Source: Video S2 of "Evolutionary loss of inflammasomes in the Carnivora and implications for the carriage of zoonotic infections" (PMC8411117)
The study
The authors compare inflammasome and cell death genes across carnivoran species, and test how dog macrophages respond to bacterial infection and to chemical inflammasome activators, with mouse macrophages as a comparison. Inflammasomes are protein complexes that sense infection or cell damage.

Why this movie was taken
It is live imaging of DH82 cells, a canine macrophage-like line, wild-type. The cells were primed with LPS (200 ng/mL) for 3 h and then stimulated with nigericin (200 μM), an activator of the NLRP3 inflammasome, for 1 h. Bright-field images were taken on a confocal microscope every minute over that hour. It is a single greyscale panel, with no fluorescent marker and no untreated control in view. No clock or scale bar is visible in the frames supplied. The file was matched to this video by file order and by its 60 frames, which fit one image per minute for 1 h.

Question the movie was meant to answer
Does the shape or integrity of the cells change during nigericin treatment, and if so how, when and in how many cells?

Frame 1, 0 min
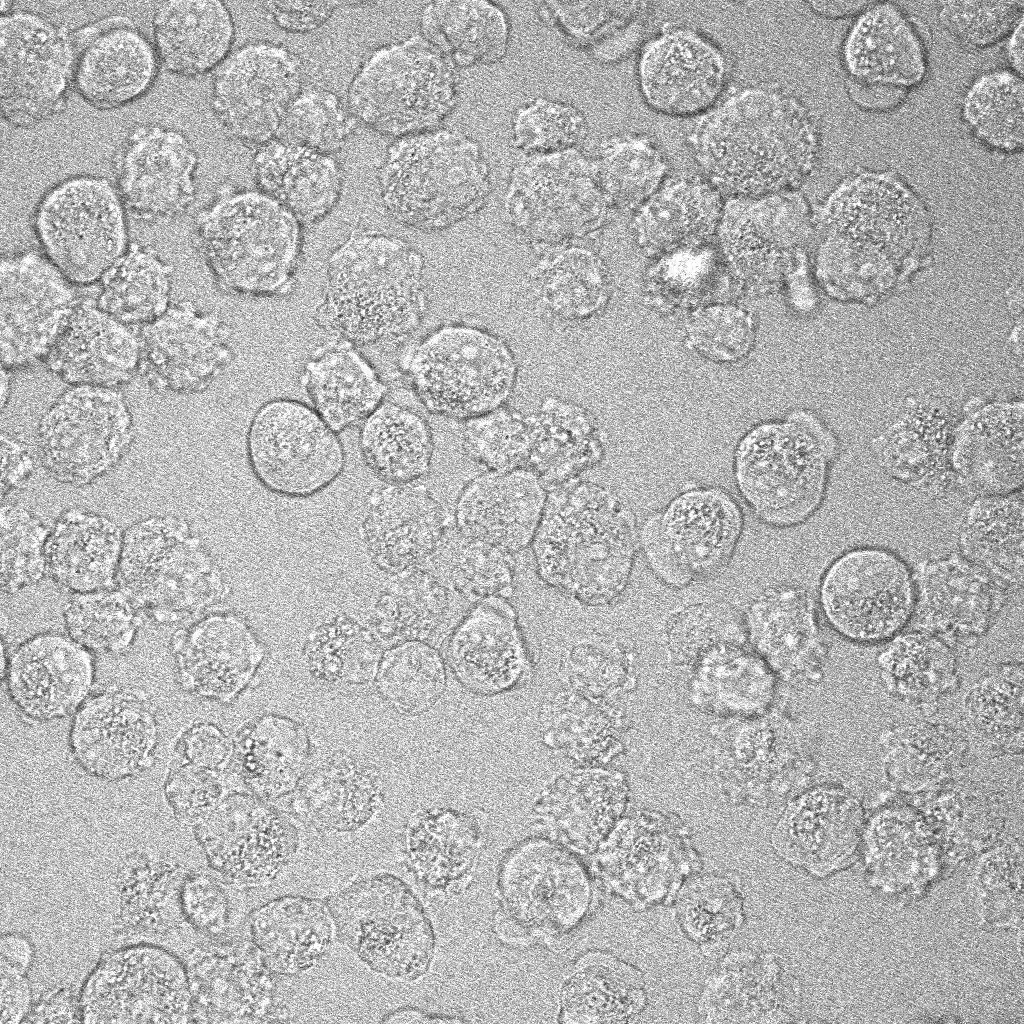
These are DH82 canine macrophage-like cells, already primed with LPS. In mouse and human macrophages, LPS sensing through TLR4 drives NF-κB-dependent production of NLRP3 and pro-IL-1β. Nigericin then exchanges potassium for protons across membranes, and the loss of cell potassium triggers NLRP3. NLRP3 recruits ASC and caspase-1, which matures IL-1β and cleaves gasdermin D; gasdermin pores let water in, so the cell swells, balloons and finally ruptures. Dogs lack a separate caspase-1 gene and carry a caspase-1/4 fusion that can still cleave pro-IL-1β (PMC11273388), so the movie tests whether canine cells carry the pathway through to visible lysis. Shape alone cannot show which protein is responsible, and with no untreated control, nigericin's direct ionic toxicity remains an alternative.

At the start most cells are rounded but intact, singly or in loose clusters, with granular, vesicle-filled cytoplasm. Many have ruffled or knobbly margins, consistent with an active actin cortex, while a minority are smooth and sharply outlined, perhaps because they are more rounded up or less firmly attached. Several already carry a clear, organelle-poor lobe or crescent on one side, either a thin lamella or a membrane bleb, and one clustered cell is unusually refractile, possibly dying or overlying debris. The population is therefore mixed from the outset, so a response to nigericin must appear as new blebs, swelling or loss of contents beyond this baseline.

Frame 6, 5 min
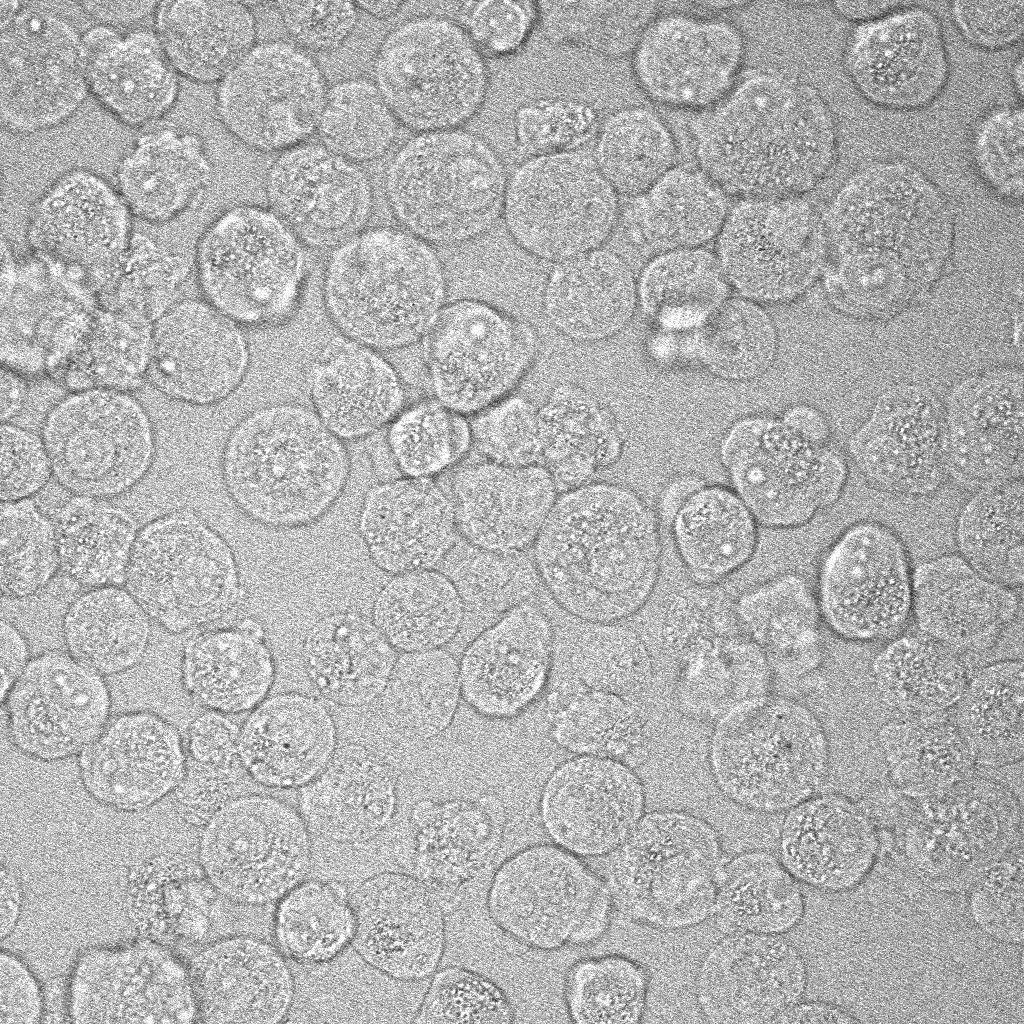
Many cells are swelling and losing their ruffles, probably because water is entering and unfolding spare surface membrane. Knobbly cells become smooth, round discs one by one, some by 2-3 min and others only by 5 min. Some widen by a fifth to a third, including one that was already smooth. Their fainter edges and more visible nuclei suggest diluted cytoplasm, though flattening could add to both.

A minority, mostly high-contrast cells, bleb instead. Their clear lobes appear, retract and re-form at different places within a minute or two, so the lobes I called lamella or bleb in these cells are dynamic blebs. Such turnover suggests that the actomyosin cortex still contracts and repairs itself. A few cells remain ruffled.

Swelling this early could reflect gasdermin pores, but mouse macrophages usually take longer to reach that stage, so nigericin's direct ionic effect is a strong alternative. Swollen cells keep their outlines and granules; I see no clear rupture.

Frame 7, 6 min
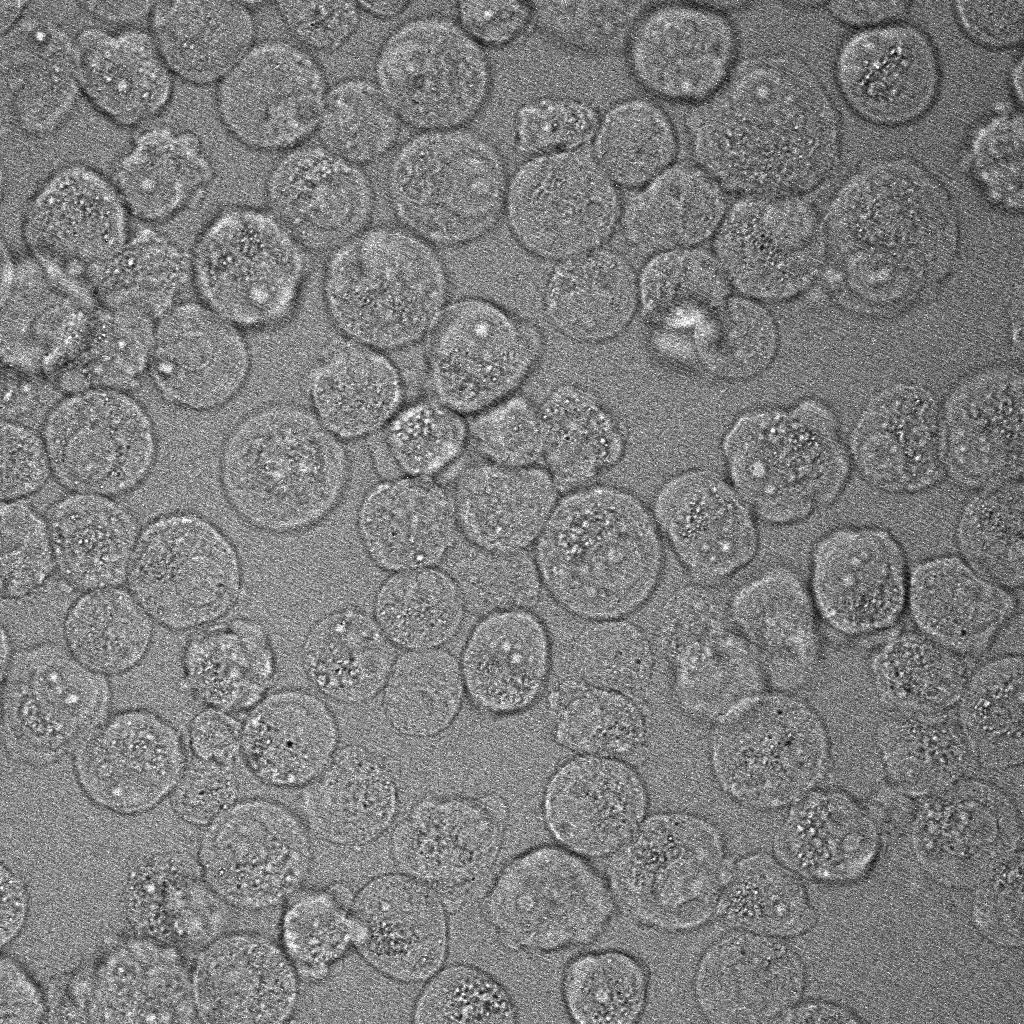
The cells that still have a working cortex keep remodelling, while the already swollen discs hold nearly the same diameter. In one compact cell, the clear cap is absorbed as the granular body broadens into an oval, so cytoplasm and organelles probably flowed into the bleb space. A pear-shaped neighbour loses its clear lobe and becomes a smooth oval. Others move the opposite way: a smooth cell at the edge of the field becomes knobbly, and a small rounded cell contracts and pushes out a lobe against its neighbour. Such reversals within a minute fit pressure-driven blebs being recaptured by actomyosin, which needs ATP and a largely intact membrane.

The steady discs suggest that their swelling has slowed, either through ionic balance or because spare membrane is used up; one minute cannot decide. A few outlines have faded, but I see no clear rupture. The whole frame is darker, so its sharper granules are not evidence of organelle change.

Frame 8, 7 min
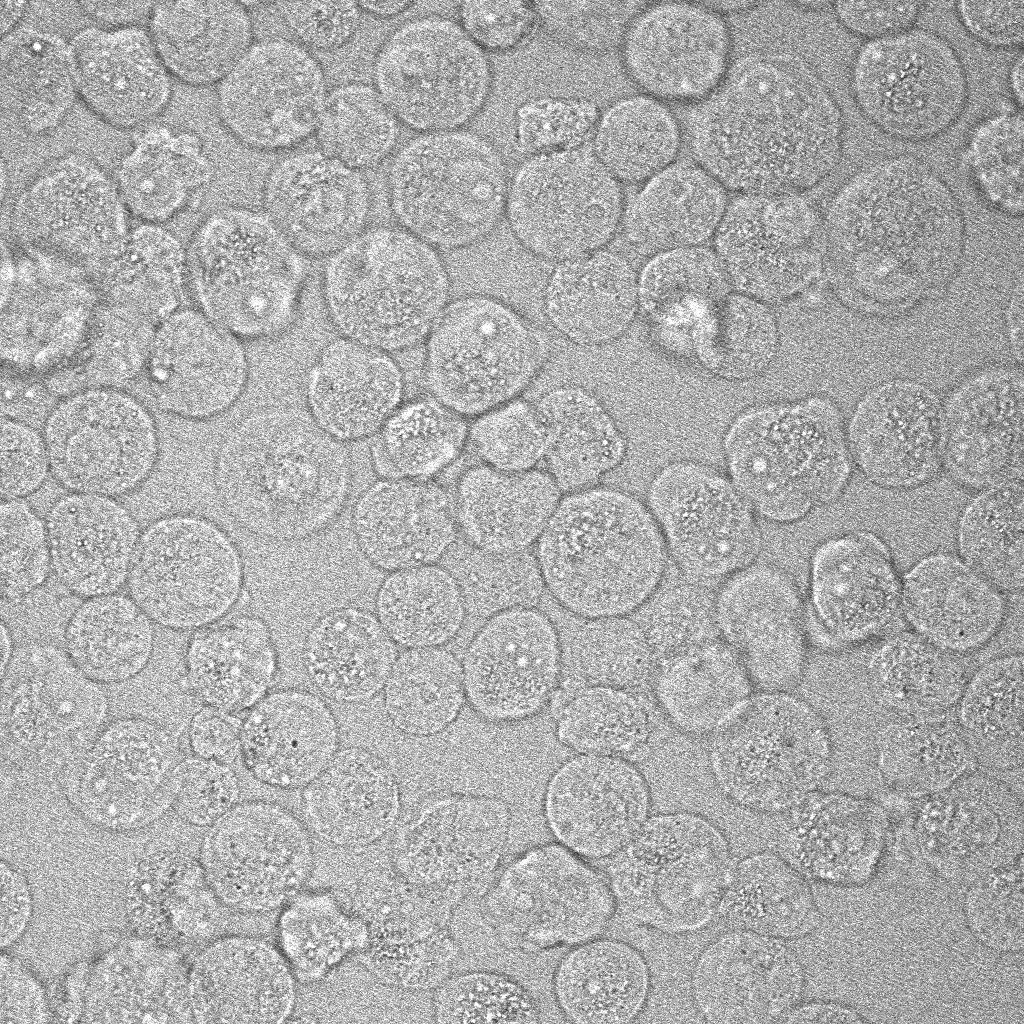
Swelling is now reaching cells that had held out. A compact, sharply outlined cell near the upper edge widens by about a tenth in one minute and loses its dark rim, and an oval cell near the centre broadens similarly. An angular cell in the right-hand cluster rounds up, and the lobed cell above it smooths its notches, as expected if incoming water takes up spare membrane. Its compact neighbour still pushes out a clear crescent, so some cortex remains contractile.

A few already swollen cells have changed further, and one may be reaching its limit. The pale disc left of centre has widened steadily, by about a third since the start, and in this minute it grows again while its rim loses roughly two fifths of its contrast and its granules stay in the middle. This could be a stretched membrane close to failure. Near the lower edge, a cell that had a crisp round outline beside a refractile neighbour now shows only scattered granules within a vague boundary; here flattening or a focus shift is as likely as rupture. The whole frame is brighter and lower in contrast than the last, though nearby cells keep clear edges. Most cells remain intact.

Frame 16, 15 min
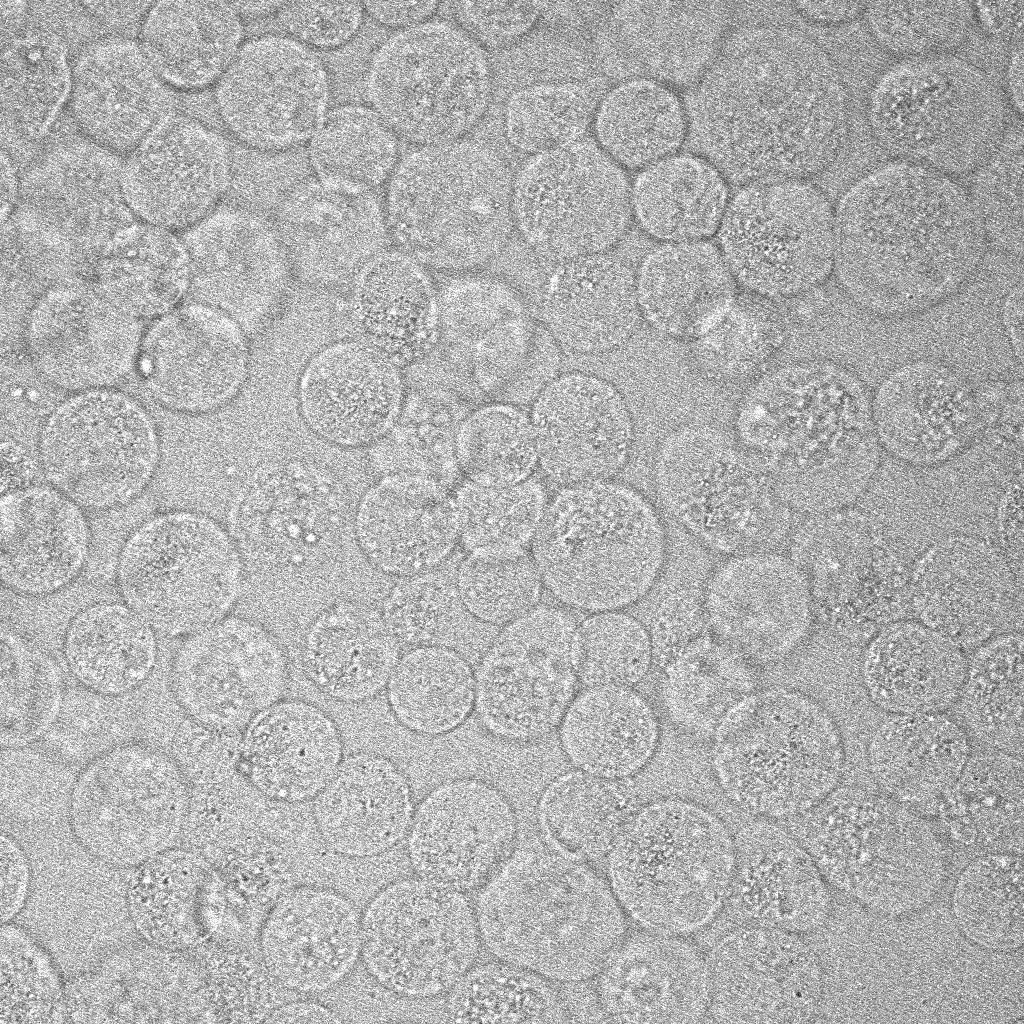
Swelling has now reached nearly the whole population, and the first cells have ruptured. The pale disc left of centre kept widening until its rim vanished between 7 and 8 min, leaving a flat sheet of granules that never regained an outline. At least six others followed by 13 min, including one at its upper right and one near the lower left at about 9 min, a small disc just left of the centre at about 12 min, and a compact cell to the right that swelled into a crisp disc by 10 min and lost its edge by about 13 min. Loss of the rim within a minute, with granules left behind, fits membrane failure and escape of soluble cytosol, although shape cannot separate gasdermin-linked tearing from nigericin toxicity. The lower-edge candidate from 7 min regained a crisp outline by 8 min, so it had probably only shifted focus.

In the remaining cells reversible blebbing has largely given way to ballooning. The last ruffled or angular cells rounded up and paled, mostly by 10-12 min. In the lobed cell right of centre, a clear lobe grew into a broad balloon by about 10 min and was not retracted, leaving the granular organelles crowded to one side; its neighbour formed a similar envelope. The cortex has probably lost its hold on the membrane or the ATP to pull it back. The large central disc barely widened, supporting a swelling limit in some cells.

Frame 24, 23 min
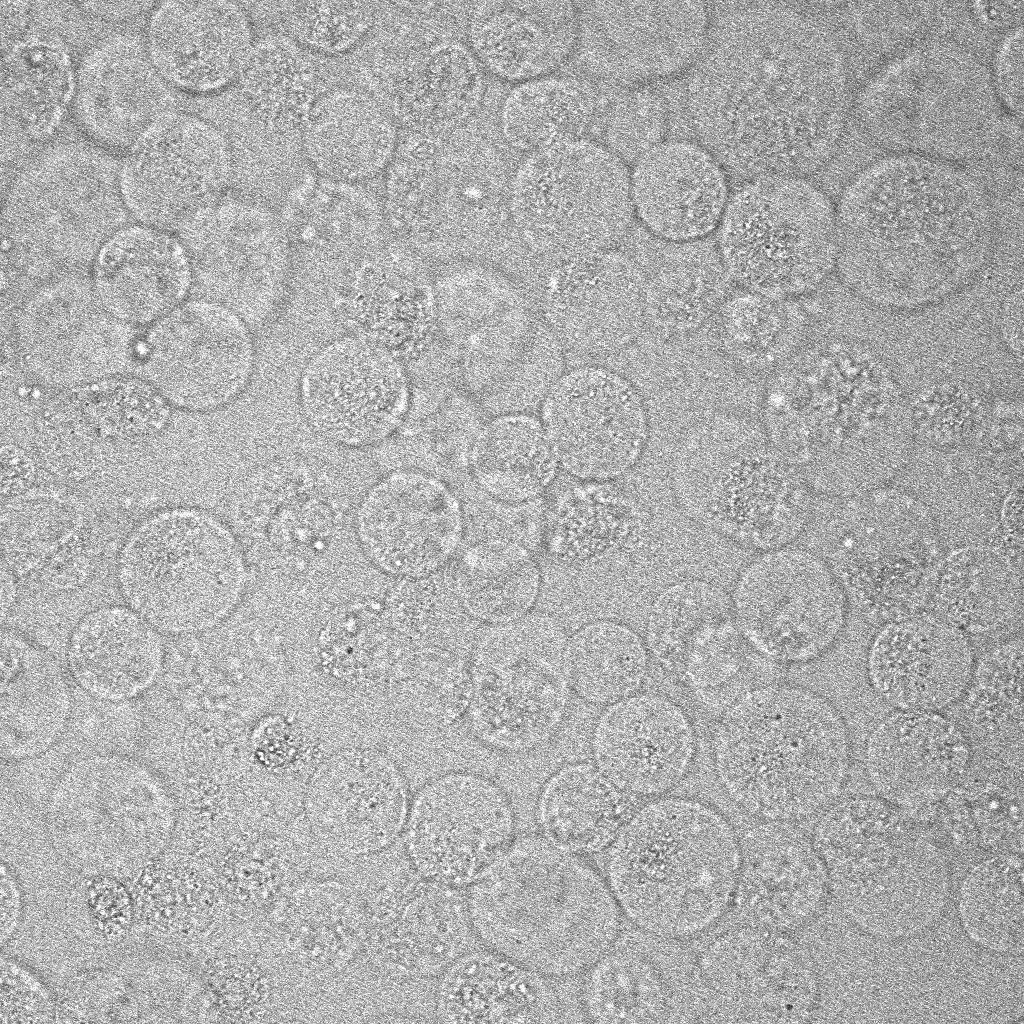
Rupture is now spreading through the swollen population one cell at a time, in many more cells than before. The large central disc kept a crisp outline and nearly constant width through 19 min, lost its boundary by 20 min, and by 22 min was a compact heap of granules. Its earlier plateau was therefore not a lasting balance. The membrane probably failed and soluble cytosol escaped, while organelles held by the nucleus and cytoskeleton stayed behind and collapsed together.

At least a dozen other cells follow the same sequence at different times between about 16 and 22 min, so each seems to have its own breaking point. A rim often disappears from one minute to the next, and some cells leave loose granules while others leave a tight heap. Many neighbours remain intact discs, and some still widen slightly. Two ballooned cells on the right keep faint envelopes around their granular bodies, so ballooning need not mean immediate rupture.

In mouse macrophages, NINJ1 drives this final tearing after gasdermin pores form (PMC9754625); here, pyroptosis and direct nigericin toxicity remain indistinguishable by shape.

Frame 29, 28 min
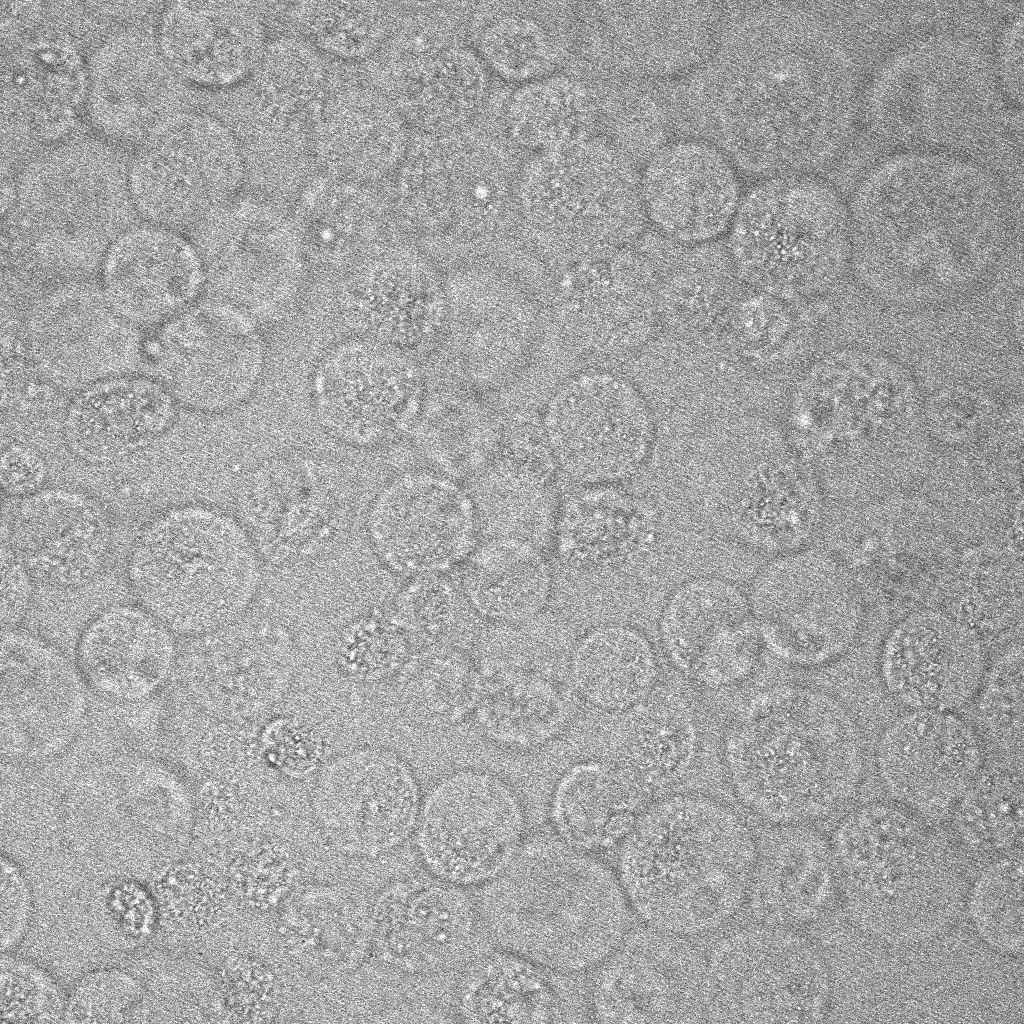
Rupture continues cell by cell, but more slowly than in the previous minutes, while the surviving discs swell little further. The small disc overlapping its larger neighbour near the centre loses its rim between 23 and 24 min. A disc below and to its right keeps only part of its edge by 25 min and then leaves a patch of granules, repeating the earlier sequence of membrane failure and collapse onto the nucleus and cytoskeleton. One to its lower left dims from about 26 min, but the focal plane also shifts slightly at 25 min, so this loss is less certain.

The larger neighbour beside the first cell stays intact, so one rupture does not promptly break an adjoining membrane. The earlier remnants draw into tighter granular ovals and heaps and neither reinflate nor resume blebbing, as expected if their barrier is permanently lost. The ballooned cells' envelopes are now harder to trace, but overall contrast has fallen too, so their rupture is uncertain. Many discs still hold their outlines, though a clear rim does not exclude small membrane pores.

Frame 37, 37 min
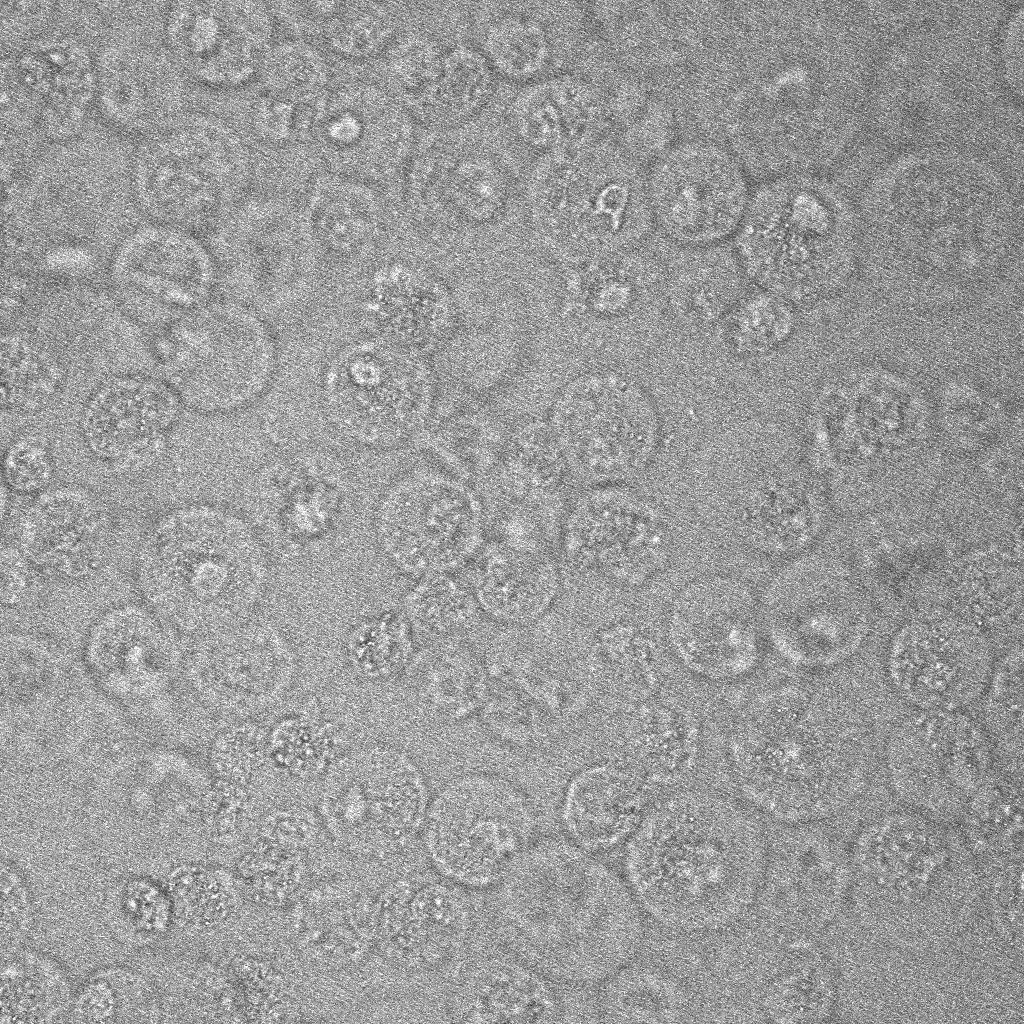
Rupture continues at staggered times, while many cells, some still with intact rims, now show a compact refractile body inside. These bodies sharpen gradually from about 30 min: left of centre, one becomes a bright ring while its host keeps nearly the same diameter. With usually one per cell, they are probably condensing nuclei, or nuclei more exposed as cytosol is diluted or lost. Vacuoles are possible too, and because they sharpen in many cells together after the field has drifted and refocused slightly, a focus change may contribute.

The disc below and right of centre loses its rim between about 31 and 33 min, leaving sparse granules. Another, behind the overlapping discs at upper left, only dims; part of its outline can still be traced, so it is not a clear rupture. A loose remnant left of centre tightens into a bright heap, consistent with organelles gathering around the nucleus after cytosol loss. The surviving discs barely widen, so nuclear change may precede final membrane tearing in some cells, though neither DNA nor permeability is labelled.

